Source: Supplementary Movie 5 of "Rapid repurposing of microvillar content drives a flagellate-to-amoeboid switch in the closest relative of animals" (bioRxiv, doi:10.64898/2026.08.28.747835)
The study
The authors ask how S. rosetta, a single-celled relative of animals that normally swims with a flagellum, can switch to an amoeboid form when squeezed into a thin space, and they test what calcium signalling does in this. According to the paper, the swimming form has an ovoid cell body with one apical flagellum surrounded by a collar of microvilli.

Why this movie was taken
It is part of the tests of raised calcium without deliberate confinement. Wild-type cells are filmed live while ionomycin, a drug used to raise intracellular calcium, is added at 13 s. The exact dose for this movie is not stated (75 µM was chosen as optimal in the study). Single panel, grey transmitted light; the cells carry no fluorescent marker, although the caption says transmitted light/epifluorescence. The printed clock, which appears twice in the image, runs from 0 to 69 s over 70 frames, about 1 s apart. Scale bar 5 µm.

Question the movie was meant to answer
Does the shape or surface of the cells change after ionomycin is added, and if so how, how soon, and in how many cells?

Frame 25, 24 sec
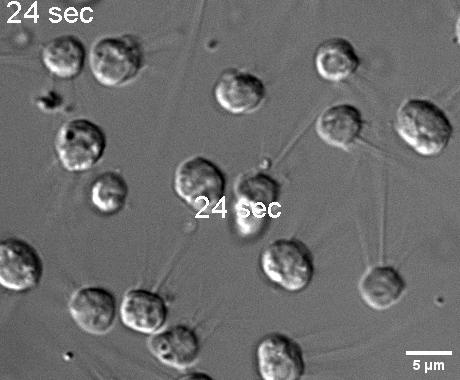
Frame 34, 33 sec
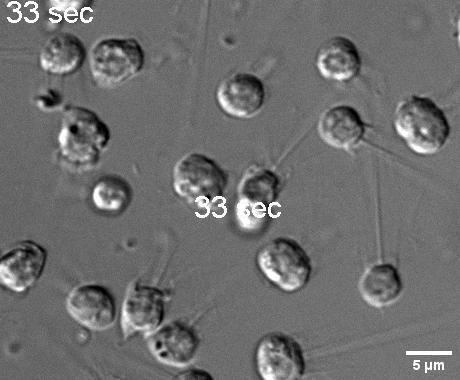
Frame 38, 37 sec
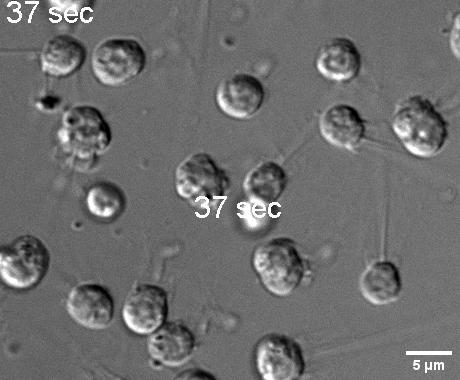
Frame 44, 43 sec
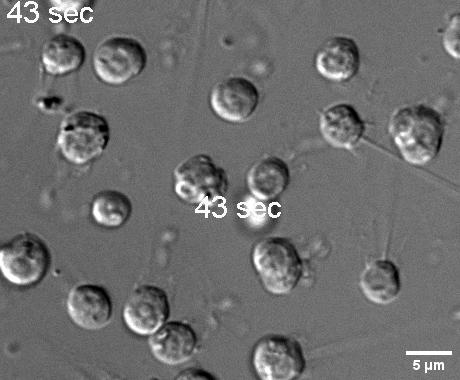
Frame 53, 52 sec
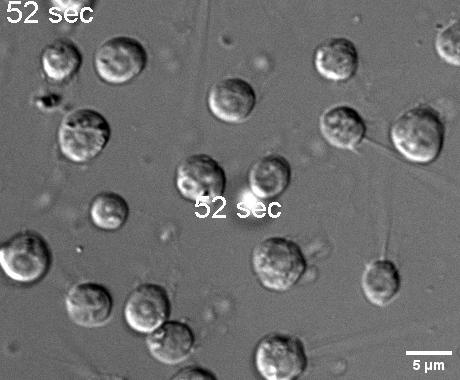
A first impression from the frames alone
Collar shortens to stubs while the flagellum stays long and straight to the end. Seen: the small lower-right cell has long microvilli at about 23-26 s and only stubs by 31-33 s, yet its sharp straight flagellum is still there at 69 s. The cell beside the large right-hand one likewise keeps a straight flagellum over short spikes. Both bodies show little blebbing. Inference: microvillar actin and the axoneme are dismantled by separable steps, and these cells may have crossed only the threshold for collar loss. It is a possible intermediate state between flagellate and rounded cell.

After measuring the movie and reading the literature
Collar shrinks first; some cells keep their flagellum
After a calcium-raising drug, two cells shrink the collar of fine fingers around their flagellum to stubs within about 20 seconds but still carry a long, straight flagellum 56 seconds after the drug, a state the paper's own Figure 2H already shows and labels at 28 seconds.

The deciding tests could not be run: the film ends 56 s after the drug, carries no actin, tubulin or calcium label, and has a single dose. What can be judged is the sequence of visible events.

Salpingoeca rosetta carries a collar of actin-filled microvilli and one microtubule-based flagellum. The first reader saw two cells in which, after ionomycin, the collar shrank and the flagellum did not. Both of 2 check out. In the lower-right cell the visible microvilli shorten from about 4.5 µm at frame 24 to under 1 µm at frame 32, while the flagellum can be traced for at least 14 µm at frames 26-38 and again at 68-70. In between it traces at only 3.5-8 µm because it swings and blurs. Since it is as sharp at frame 68 as at frame 26, when microvilli were visible, lost focus does not explain the missing collar. The second cell keeps two or three spikes and a straight flagellum from frame 24 to 70. The claim that both bleb less is weak: they are not outliers.

Across this movie and Supplementary Movie 7, nine cells had a filament that could be followed by eye. Four kept it to the last frame and five lost it. Four showed collar stubs with the flagellum still long: the two named cells, one in Movie 7 that lasts to 1:28, and a neighbour that then lost its filament at frames 37-44. Other cells do not show this order clearly: one lost collar and filament almost together, one kept both, and in three the order could not be read.

So collar and flagellum can be lost at different times, as the first reader inferred. That these cells crossed only a lower calcium threshold is not shown. A slower, variable flagellar step fits as well and is simpler, though only one of four cells was seen to move on.

The state is already in the paper. Figure 2H, 28 s after ionomycin, labels a shortened microvillus and a persisting flagellum on one cell, and the Figure 4K cartoon draws a transition cell, made by plunge freezing, with a fraying collar and a flagellum. The text says only that ionomycin cells retract the collar and bleb. Figure 4L draws no flagellum after 1 min of ionomycin, which the two cells at 56 s do not match. Earlier work on confined cells described an amoeboflagellate stage, flagellar loss in most but not all cells within 500 s, and microvilli that persisted at first (PMC7895527). What remains new is small: longer persistence, and the 4-to-5 split in nine cells. It is a real, clean and ordinary observation.

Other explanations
1. Threshold model of the first reader (these cells crossed only the collar-loss threshold; a stable intermediate): about 17%. For: 3 of 4 collar-less cells keep the flagellum to the end of film. Against: 1 of 4 goes on to lose it; the paper's calcium pulse at 75 µM is strong and near-synchronous in other cells (Fig. 2F). Not testable without a calcium readout and doses.
2. Flagellum stuck to glass or a neighbour and mechanically held: about 7%. For: straight filaments; B's passes the large cell. Against: A's swings by about 12 degrees and returns. B is not excluded.
3. Collar only tilted out of focus: about 3%. Against: flagellum equally sharp at f26 and f68-70, microvilli visible only at f26.
4. Drug-damaged cells with a rigid axoneme: about 3% as the whole explanation. For: some Movie 7 cells swell or lyse. Against: A and B stay intact to the end.

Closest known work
Nearest: the source preprint, Fig. 2H (opened): same drug, organism and state at 28 s. Left as new: only persistence to 56 s (75 s in Movie 7), and the split of 4 kept, 5 lost among nine scorable cells.
PMC7895527, Brunet 2021 eLife (opened): confined S. rosetta passes through an 'amoeboflagellate' form; most but not all cells retract the flagellum within 500 s; microvilli 'initially persisted' in amoeboid cells. Same: early retention and cell-to-cell variation. Differs: confinement rather than ionophore, and the collar outlasts the flagellum.
PMC7358129 and PMC5068960 (abstracts only): flagellar detachment in Chlamydomonas; relevant to neighbours that seem to shed, not to A and B.
PMC3377674 (abstract only): ionomycin changes starfish oocyte structure; no flagellum.

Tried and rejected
Tilt or focus as cause of the short collar: rejected for A by equal flagellar sharpness at f26 and f68-70; not run as a measurement for B. Black frames 13 and 14 repeat the frame before, the only duplicates. True flagellar shortening of A at f40-66: rejected, full length returns at f68. Less blebbing as a separator of A and B: not supported; the cell near x 140, y 305 merged with its neighbour in segmentation, another cell was not tracked and one had an unstable mask, and these values were discarded. Whole-field count: tried; the seven other main-movie cells checked gave no in-focus filament that could be followed (the bottom cell keeps only a faint, defocused line), so they were left out. In Movie 7 the cell near x 525, y 270 was left out because flagellum and microvilli could not be told apart. Movie 2: confounded by debris.

